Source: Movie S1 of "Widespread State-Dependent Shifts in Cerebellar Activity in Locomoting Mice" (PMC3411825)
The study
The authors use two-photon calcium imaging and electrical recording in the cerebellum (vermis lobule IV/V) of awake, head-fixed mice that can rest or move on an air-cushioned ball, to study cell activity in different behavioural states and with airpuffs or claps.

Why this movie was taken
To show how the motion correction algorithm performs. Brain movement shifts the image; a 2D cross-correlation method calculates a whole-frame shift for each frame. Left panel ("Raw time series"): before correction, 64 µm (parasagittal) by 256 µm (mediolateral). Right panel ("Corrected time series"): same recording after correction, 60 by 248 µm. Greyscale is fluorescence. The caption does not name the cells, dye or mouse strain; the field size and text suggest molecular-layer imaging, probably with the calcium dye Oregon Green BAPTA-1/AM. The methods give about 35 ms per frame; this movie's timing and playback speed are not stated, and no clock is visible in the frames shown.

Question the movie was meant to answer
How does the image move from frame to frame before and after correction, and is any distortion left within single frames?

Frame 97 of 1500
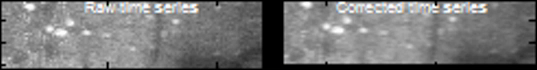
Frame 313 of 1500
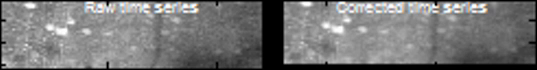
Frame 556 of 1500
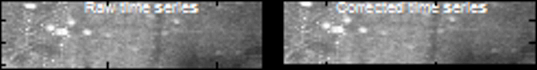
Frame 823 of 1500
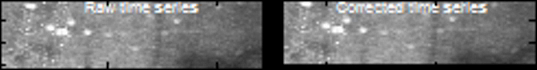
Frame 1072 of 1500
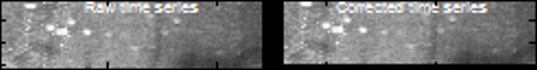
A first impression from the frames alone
Activity and brain position repeat in a two-phase cycle about every 3 s. Seen: glows starting at about 370, 448, 559, 652, 730, 835 and 918 are each followed by a slide furthest at about 430, 520, 613, 688, 787, 889 and 970. The intervals between slides are 75-102 frames, roughly 2.6-3.6 s at an assumed 35 ms per frame. The raw kymograph shows rapid jitter near the resting level, then an abrupt offset to the other side. Inferred: this is much slower than breathing or pulse and probably slower than single strides, so it may be a rhythm of starting and stopping locomotion or of postural adjustment. The background does not mention it.

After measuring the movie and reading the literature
Cerebellum glows, then slides, about every 3 seconds
In one movie from one awake mouse, seven flushes of cerebellar brightness in a row were each followed about two seconds later by a 2-3 micrometre slip of the brain, most likely because the mouse made a run of short movements, though its movements were not recorded alongside.

What cannot be tested comes first: Movie S1 carries no treadmill speed, mouse video or stimulus marks, so the cause of what it shows is inferred, from one movie of one mouse.

The first reader's pattern is in the pixels. The landmarks make seven parasagittal slides between frames 370 and 1000, all within 3 frames of the listed times. Each is 2-3 µm and follows a brightening of the neuropil by 56 ± 10 frames, about 2 s if a movie frame is 35 ms. Both halves of the field move together and the corrected panel is almost still, so this is whole-field motion. Two earlier pairs make nine. In 9 of 9 the tissue jitters more during the glow than after the slide, and is dimmer at the slide; in 9 of 9 it shifts sideways between the phases; in 7 of 9 it returns more slowly than it left. Quiet stretches show no such cycle. The pairing is not perfect: brief glows at about 190, 1081 and 1213 had no new slide, and a shift test that keeps the cycle gives only p=0.046.

Most likely (about 0.8) the mouse made a string of short movements. The paper shows cerebellar fluorescence and co-activation rising with locomotion, and in Movie S3 movement and activity rise together (r=0.80), though not in S2 (r=0.07). Airpuffs or claps may have triggered some bouts; other recordings in the paper have them seconds apart. A focus shift probably contributes: matched for frame number, structure resembles rest less in slide frames (0.923) and somewhat less in glow frames (0.972) than among rest frames (0.997).

Is 3 s a rhythm? Not shown. Six intervals with CV 0.14 are more regular than a Poisson process but not than events that cannot recur within 60 frames (p=0.08 and 0.17). A pause breaks the sequence, and neither S2 nor S3 shows a 3 s peak.

The source paper used S1 to show that motion correction works. None of its eight figures plots brain position, nor do the passages read describe this sequence. The nearest known result is lateral brain motion of about 1.8 µm locked to locomotion onset in hippocampus. What is left is small: in this cerebellar recording the largest offset comes late, as the glow fades. Recording brain position with treadmill speed would show whether it marks stopping.

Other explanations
1. Imposed stimuli. Airpuffs and claps came seconds apart in other recordings (Figs 1A, 3A, 4). For: abrupt glow onsets. Against: the schedules drawn look irregular, and responses at rest last about 0.5 s (Fig 2) v about 2 s here. Untestable in S1. About 0.2 as trigger, compatible with bouts as mediator.

2. Axial focus shift changing brightness. For: with frame numbers matched (23), structure correlation with rest is 0.923 in slide frames, 0.972 in glow frames and 0.997 among rest frames, so both phases depart from rest; vessel and left edges show position-like residuals in slide frames. Real activity or jitter blur could also lower the glow value. Against: x and y explain 33% of brightness; the glow is broad and is dimmer by the slide, when structure departs most. Not excluded as a contributor to the glow; about 0.15 as its main cause.

3. Breathing or pulse. Far too slow by established knowledge, and absent in quiet stretches. Below 0.02.

4. Chance spacing. Six intervals fit a refractory renewal process. This speaks against a rhythm, not against the glow-slide pairing.

5. Bergmann glia as glow source. Fast onset favours neurons; cell types cannot be told apart here. About 0.1.

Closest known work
Nearest: PMC5327464 (passages read). Two-photon imaging of hippocampus in head-fixed mice on a wheel. Same: lateral brain motion locked to locomotion onset, median 1.8 µm, with a preferred medio-rostral direction; behavioural immobility is not brain immobility. Differs: hippocampus; the passages describe onset, not a shift as activity fades; locomotion lasts longer (median 12.1 s, IQR 3-15 s); no 3 s cycle. Left as new: in cerebellum, the largest offset comes late, as the glow fades, in 9 of 9 cycles of one movie.
PMC7318612 (passages read): axial shifts with running change apparent fluorescence in mouse V1. Same: movement-linked displacement and brightness confound. Differs: cortex, axial, no cycle.
PMC5559509 (passages read): rigid image jitter, sudden jumps and slow drift; no tie to bouts in passages read.
PMC3411825 (source; passages and all figures): locomotion-linked cerebellar activity.
PMC4181491 (search listing only): dural vessels constrict in locomotion; diameter, not brain position.

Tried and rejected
Duplicate or spliced frames: none adjacent. Display or tracking artefact: left and right halves agree; corrected panel nearly still. Position-driven brightness: 33% of variance. Strict periodicity: unproven (intervals 72-105 frames; refractory null not excluded; whole-movie CV 0.54). A 3 s rhythm elsewhere: absent in S2 and S3; S2 has a weak about-1-s activity peak (camera rates inferred from counters). Dropped on checking: that the slide goes past rest on both axes every time (x does so in 7 of 9), that glow frames keep rest-like structure (0.972 v 0.997), and that the slide always recovers more slowly than it arises (7 of 9). Strides: untestable at every third frame. Searches for a post-locomotion slide found no direct match; they cover titles and abstracts of open papers only.

